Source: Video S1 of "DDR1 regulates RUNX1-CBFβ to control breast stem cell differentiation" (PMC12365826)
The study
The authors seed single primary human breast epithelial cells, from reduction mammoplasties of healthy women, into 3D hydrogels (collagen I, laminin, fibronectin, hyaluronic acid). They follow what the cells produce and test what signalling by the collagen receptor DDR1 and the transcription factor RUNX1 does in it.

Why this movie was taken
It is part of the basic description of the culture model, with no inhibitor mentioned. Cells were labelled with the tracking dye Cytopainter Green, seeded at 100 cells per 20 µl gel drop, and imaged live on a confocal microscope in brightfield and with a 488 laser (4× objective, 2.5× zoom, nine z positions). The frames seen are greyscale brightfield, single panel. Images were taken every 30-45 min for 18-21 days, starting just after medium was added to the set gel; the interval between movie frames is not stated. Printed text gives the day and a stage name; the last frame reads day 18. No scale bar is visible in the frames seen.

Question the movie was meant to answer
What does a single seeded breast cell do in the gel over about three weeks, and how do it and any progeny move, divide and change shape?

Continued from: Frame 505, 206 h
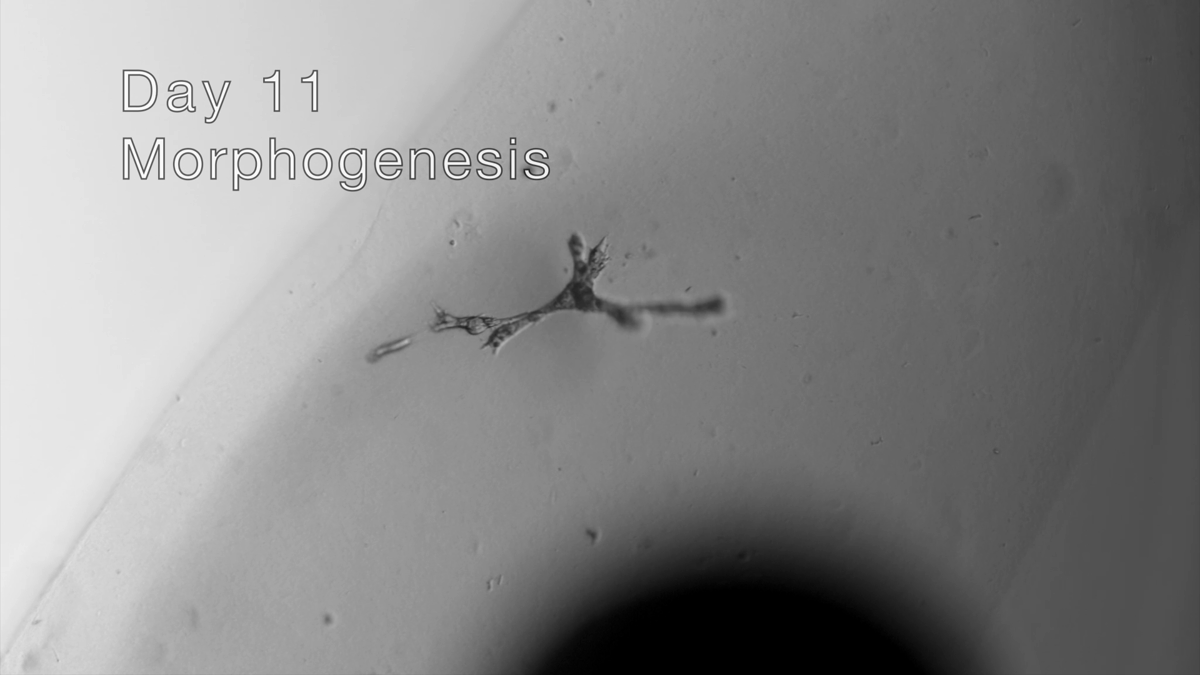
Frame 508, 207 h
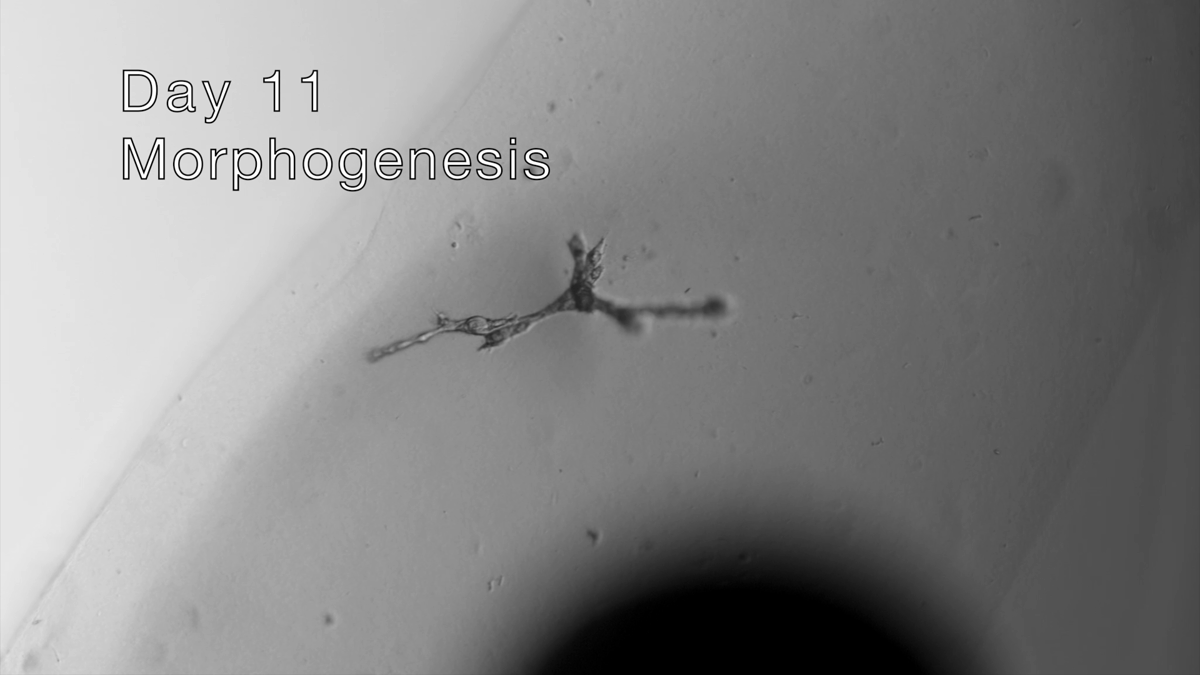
The leading cell and the arm behind it restore their connection within about an hour, so the gap at 206 h was a brief thinning or parting and not a lasting escape. The pale elongated body first gathers into a compact, bright bulge with a pointed front and a thin strand running back to the arm. The bulge then spreads out, and the link becomes a thicker, beaded, continuous cord. The arm's splayed end spikes mostly disappear, leaving one short side spike, as if its protrusive activity has been redirected into the cord.

The far tip ends almost where it began, so this is refilling of an existing path more than advance. Probably the leader and followers shuttle along a channel or aligned collagen made by earlier traction and proteolysis, where re-entry is easy; this strengthens the earlier idea that part of the pale shape was matrix. Cadherin contacts may re-form, but junctions cannot be seen.

The central fork and opposite arm hardly change, so remodelling is local to this tip. No division or lumen is evident.

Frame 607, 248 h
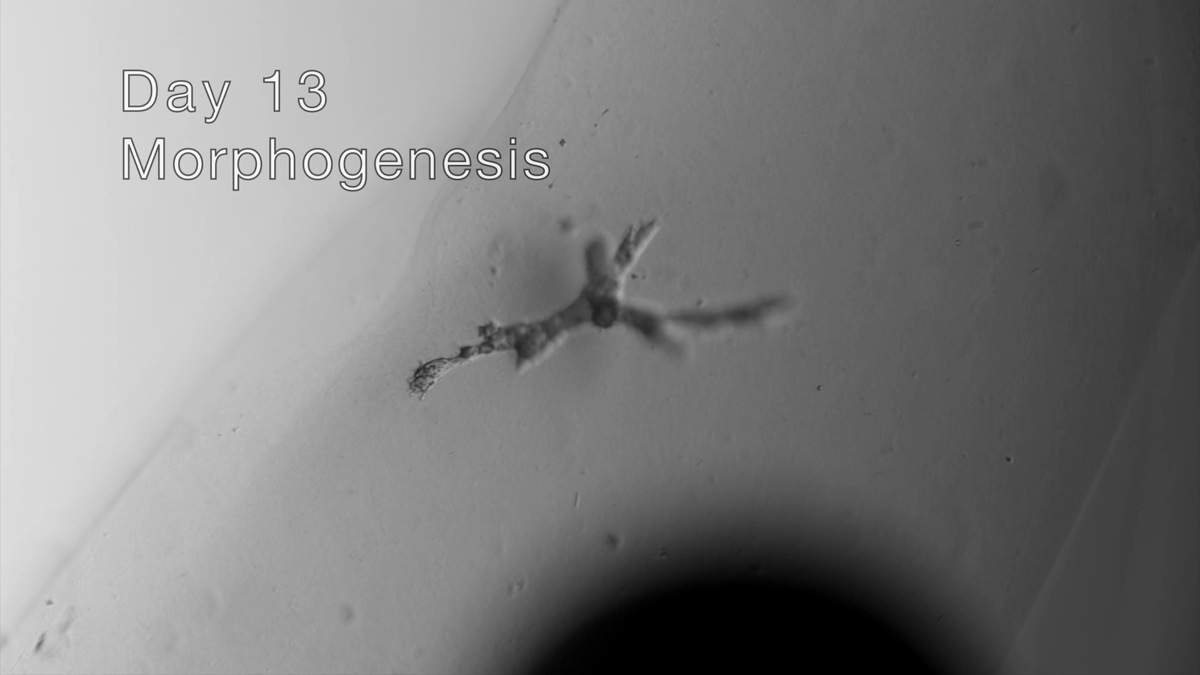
The colony is shifting from exchanging leader cells to building lasting arms, and it appears to be pulling the gel inward. Measured from the node, the far arm lengthens by about a third and its side bump becomes a true branch. One central prong grows by over half and swings away from its blunt sister, strengthening the tip-bifurcation idea. The strand behind the edgeward arm also thickens, probably through proliferation and cells moving in, though no division is resolved.

The edgeward tip no longer detaches. It is a smooth bulb at 214 h, splays by 234 h, and is a broad, spiky club at 248 h, suggesting several cells share the lead and grip collagen through actin-rich protrusions. It ends slightly nearer the node, but specks between the colony and gel edge shift inward with it, more than those on the opposite side. Collective actomyosin traction, reeling in matrix, fits better than cell retreat; gel relaxation could contribute. Deeper arms are out of focus, and no lumen or layering is resolved.

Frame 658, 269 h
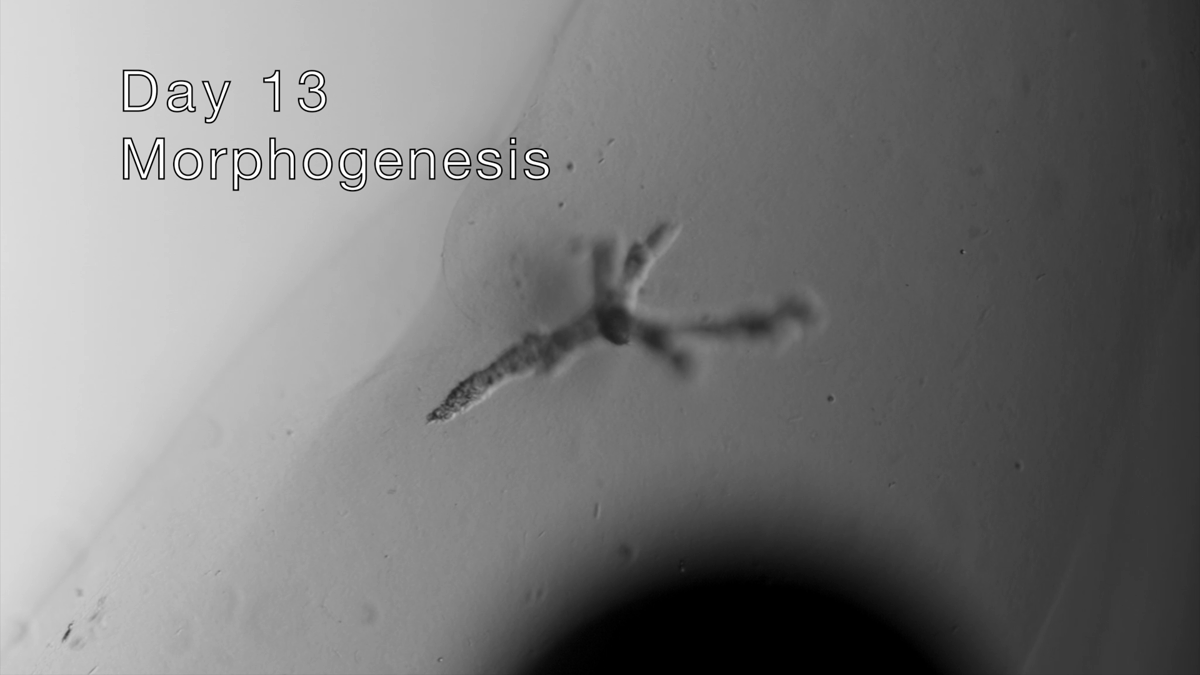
The edgeward arm is consolidating from a loose string of cells into a coherent branch. On day 13 its splayed tip first narrows to a point, with short spikes facing forward. The rough mound behind it then merges into the shaft, the thin neck fills, and the lower spur shrinks. By 269 h the arm is a thick, tapered cord, but only slightly longer. Follower cells probably moved into the neck, helped by proliferation, while stronger cadherin contacts packed them together; no division or junction can be resolved.

The other arms extend little. The far arm ends in a knob, perhaps a developing end bud, though it lies out of focus.

The gel edge beside the colony is now clearly indented, and specks along it move inward even after the shared field shift is subtracted. This strengthens the idea that collective actomyosin traction reels in collagen, so the arm may be stabilising against a tensed, aligned matrix. General gel relaxation remains possible. No lumen or layering is resolved.

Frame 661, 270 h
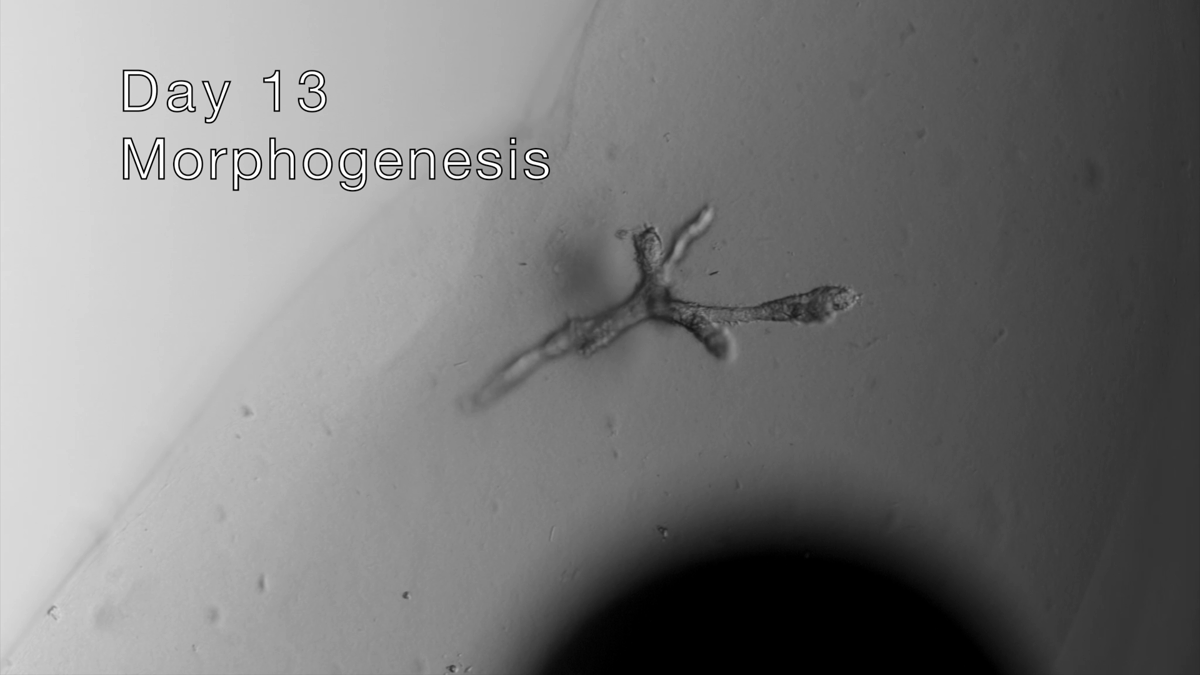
The colony keeps its architecture over this hour. The abrupt change is mainly a new focal depth, which now shows the far arm sharply and blurs the edgeward one. Measured from the node, all arms keep nearly the same length, so the branches are not visibly growing at this timescale.

The far arm is a narrow shaft widening into a club with a granular, many-celled surface and a few tiny protrusions at its tip, which strengthens the end-bud idea. Its lower side branch is also a solid, blunt outgrowth. Probably cells accumulate at the tips by proliferation and inward movement, while the slimmer shaft is held by tension and cell contacts. The arms lie at different depths, so the colony branches in three dimensions, and the dark knob earlier over the node may have been tissue at another level.

The gel-edge indentation is now faint, so it may be confined to the edgeward arm's depth. The pale shaft centres do not establish a lumen; layering and divisions are unresolved.

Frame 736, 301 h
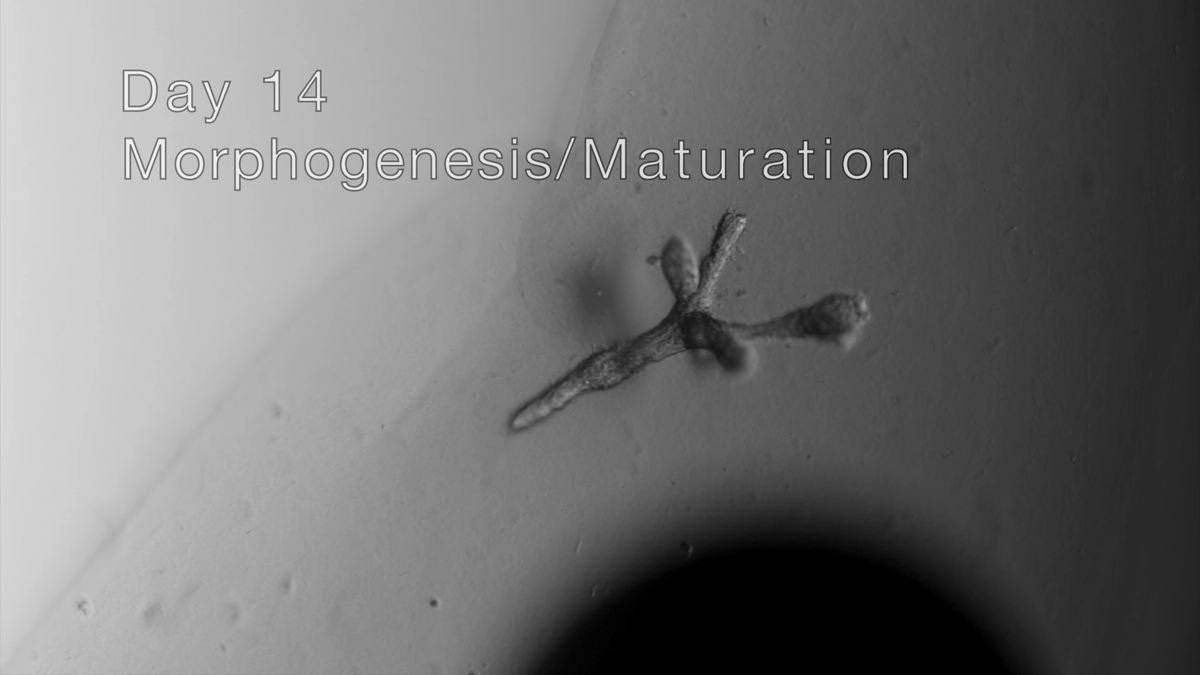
The colony has shifted from lengthening its arms to filling them out. The edgeward arm keeps its length but becomes an evenly contoured, tapered branch, with fine streaks along its shaft that suggest elongated, axially aligned cells. The blunt central prong swells steadily into a smooth oval bulb and its neighbour thickens; both lengthen modestly. The far club broadens and gains a small lower lobe, supporting the end-bud idea, although depth and blur exaggerate some widths. Proliferation with cells moving into the tips, while cadherin contacts tighten, would explain growth in girth.

The far arm shortens by about 15%, mainly because the node moves toward its tip, which moves little relative to nearby matrix. Specks on opposite sides also converge slightly, consistent with actomyosin tension compacting collagen; gel shrinkage or tilting arms could contribute.

"Maturation" is the authors' label: neither lumen, layers nor divisions are resolved.

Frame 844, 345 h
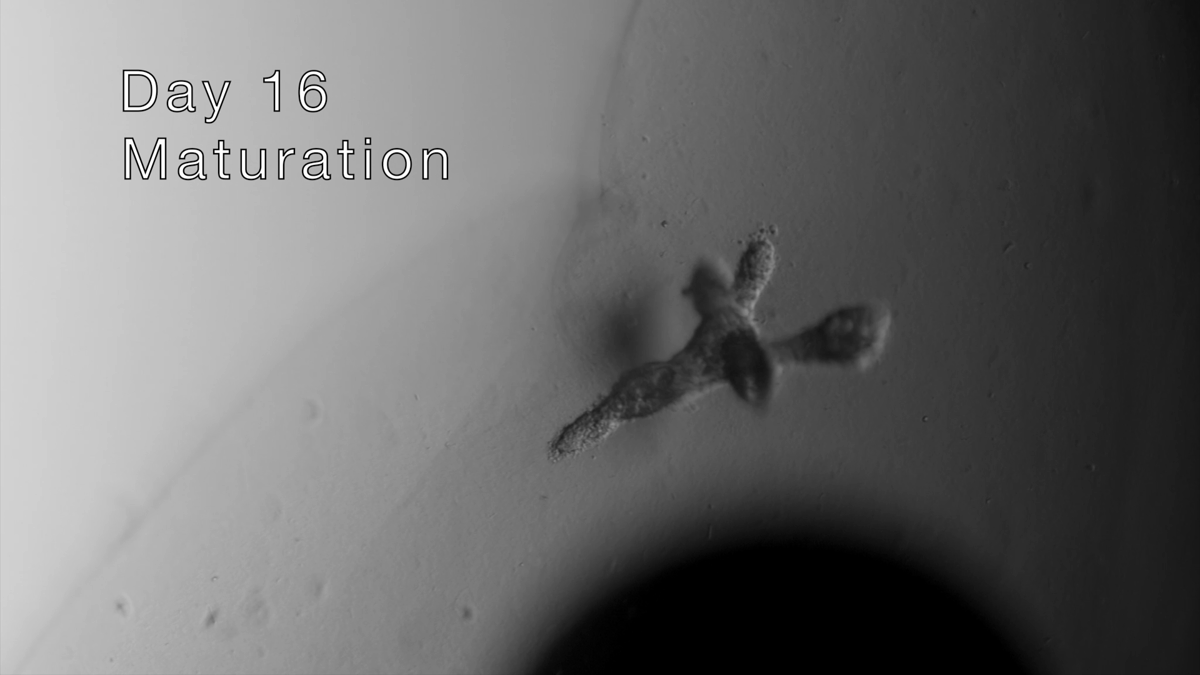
The colony has stopped extending and is becoming shorter and stouter, as if its own tension now outweighs outgrowth at the tips. The slender prong loses about a fifth of its length and widens by roughly half, while the far arm shortens again. The edgeward arm keeps its length but thickens, and the node broadens into its base. Proliferation and inward cell packing probably add girth while actomyosin contraction draws the arms in. Specks on the gel-edge side move inward with the colony, consistent with continued collagen compaction, though bulk gel movement contributes.

The tips also change character. The slender prong first trails a point at 315 to 320 h, then carries a cluster of tiny round bodies from about 323 h, one of them already separate. The edgeward tip later turns granular too. These may be rounded cells or fragments left as the tip retracts, blebs, or early cell death; brightfield cannot distinguish them.

Pale internal patches in the thick shaft and far club could be early cavities, but focus shifts mimic this, so no lumen is established.

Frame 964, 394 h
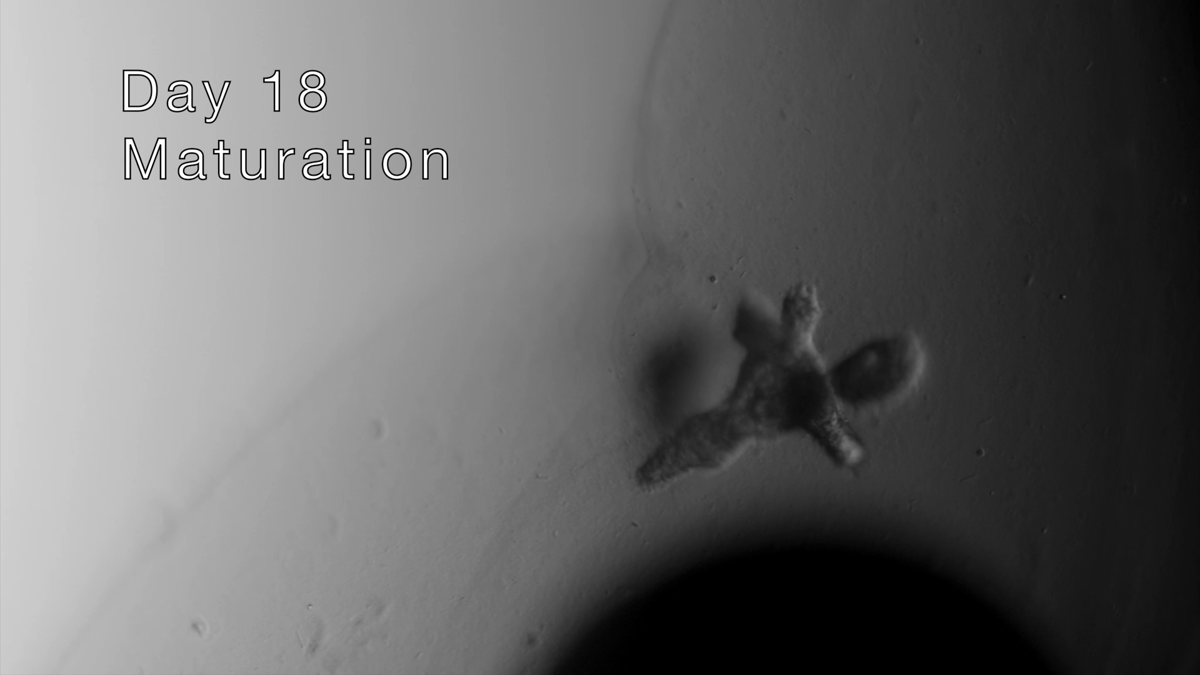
The colony compacts around its node while keeping its branches, so contraction still outweighs outgrowth. Gradually, the edgeward and far arms each shorten by about 15%. The node fills out into their bases, and the far club's shaft is drawn in until the club sits almost on the node. Specks on all sides converge slightly toward the colony after the shared drift is removed, which fits actomyosin traction compacting collagen, though general gel shrinkage could add.

One apparent exception is the dark lobe beside the node, which from about 361 h emerges as a short, granular arm. It may be growing, but an arm tilting into focus as the colony contracts is more likely.

The slender prong's tip becomes knobbly and the edgeward tip sheds its grainy fringe from view, so neither shows spreading breakdown. The far club's pale centre persists and sharpens, making a small cavity more plausible; a rounded, defocused tissue can look similar. Layers and cell identities remain unresolved.

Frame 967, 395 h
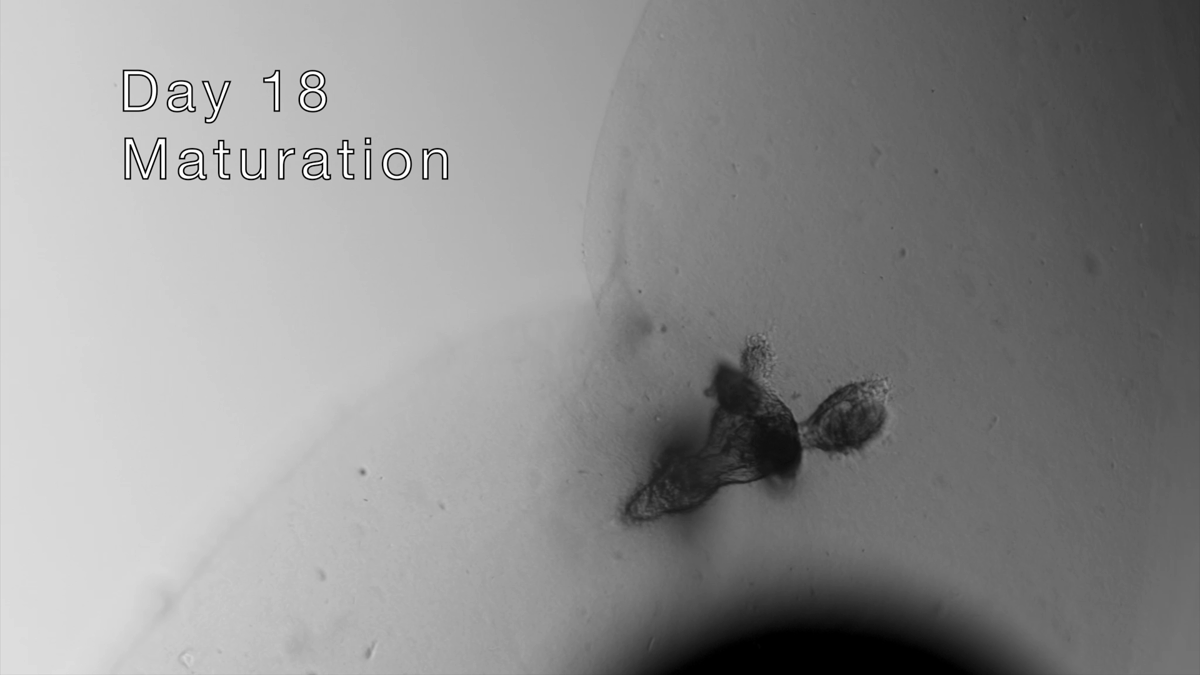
The colony keeps its branched architecture across a break in the imaging. The abrupt change is mostly a shift of field and focal depth, so it cannot be read as an hour of morphogenesis. The short granular arm that emerged late beside the node is now only a blur beneath it, which supports the view that it came and went with depth and not by growth or retraction.

The sharper focus shows that a narrow neck still joins the far club to the node. It is very short, a small fraction of the shaft seen on day 13, so the shaft has been almost but not completely drawn in. The club is granular and many-celled, with a fine fringe of probable short protrusions or rounded cells, so its surface may still grip collagen. Lengthwise streaks in the edgeward shaft fit elongated cells or folds held under tension.

The club's darker interior and small pale patch weaken the case for a large open cavity; a small one remains possible. Layering and luminal or basal identity remain unproven.

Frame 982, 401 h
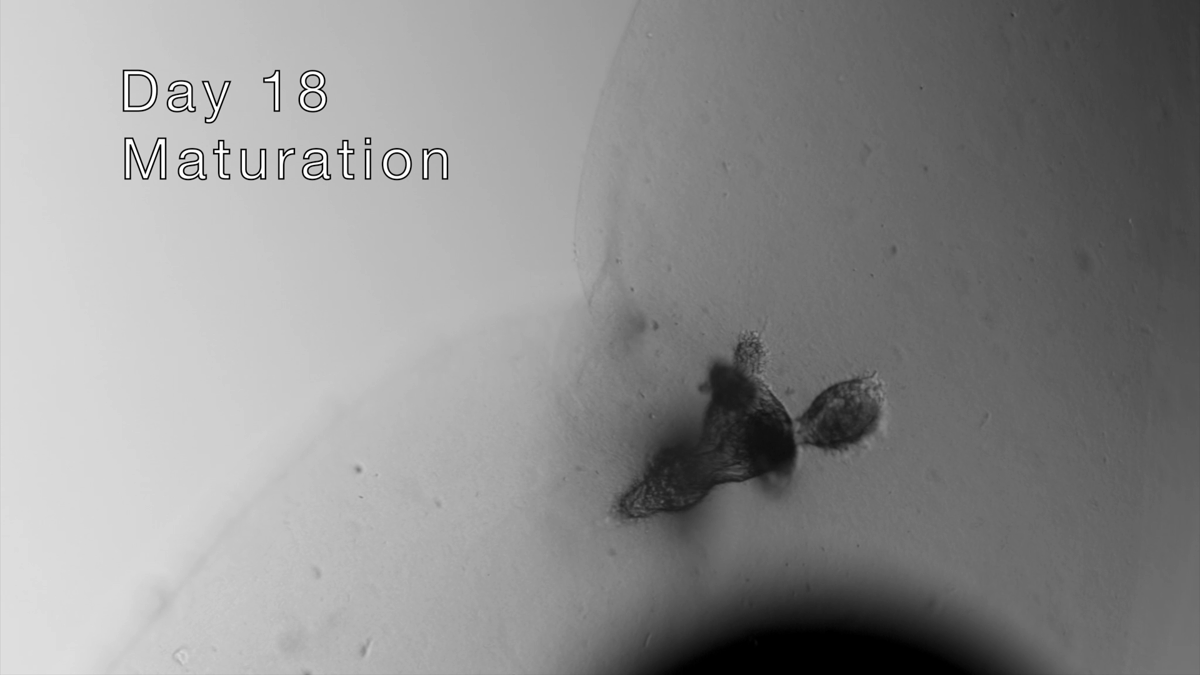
The colony has settled into a stable branched form and does not visibly change over this interval. Once the small shift shared with nearby specks is removed, its arms, node and the narrow neck to the far club all keep their positions and proportions. On day 6 the chain could lengthen by about a quarter in one step; now cell contacts, packing and anchorage to collagen probably hold the tissue together, with contraction and matrix resistance close to balance. Images through the interval keep changing in fine detail as the gel drifts, so the stability belongs to the tissue and is not a held picture.

The far club and slender prong keep their granular surfaces and fine fringes, with no spreading breakdown, so late collapse looks unlikely here.

Overall, the movie so far supports one founder cell producing moving progeny that gathered, branched and compacted into an organoid, although cells joining from other depths cannot be excluded. A lumen, layering and luminal or basal identities remain unproven in brightfield.

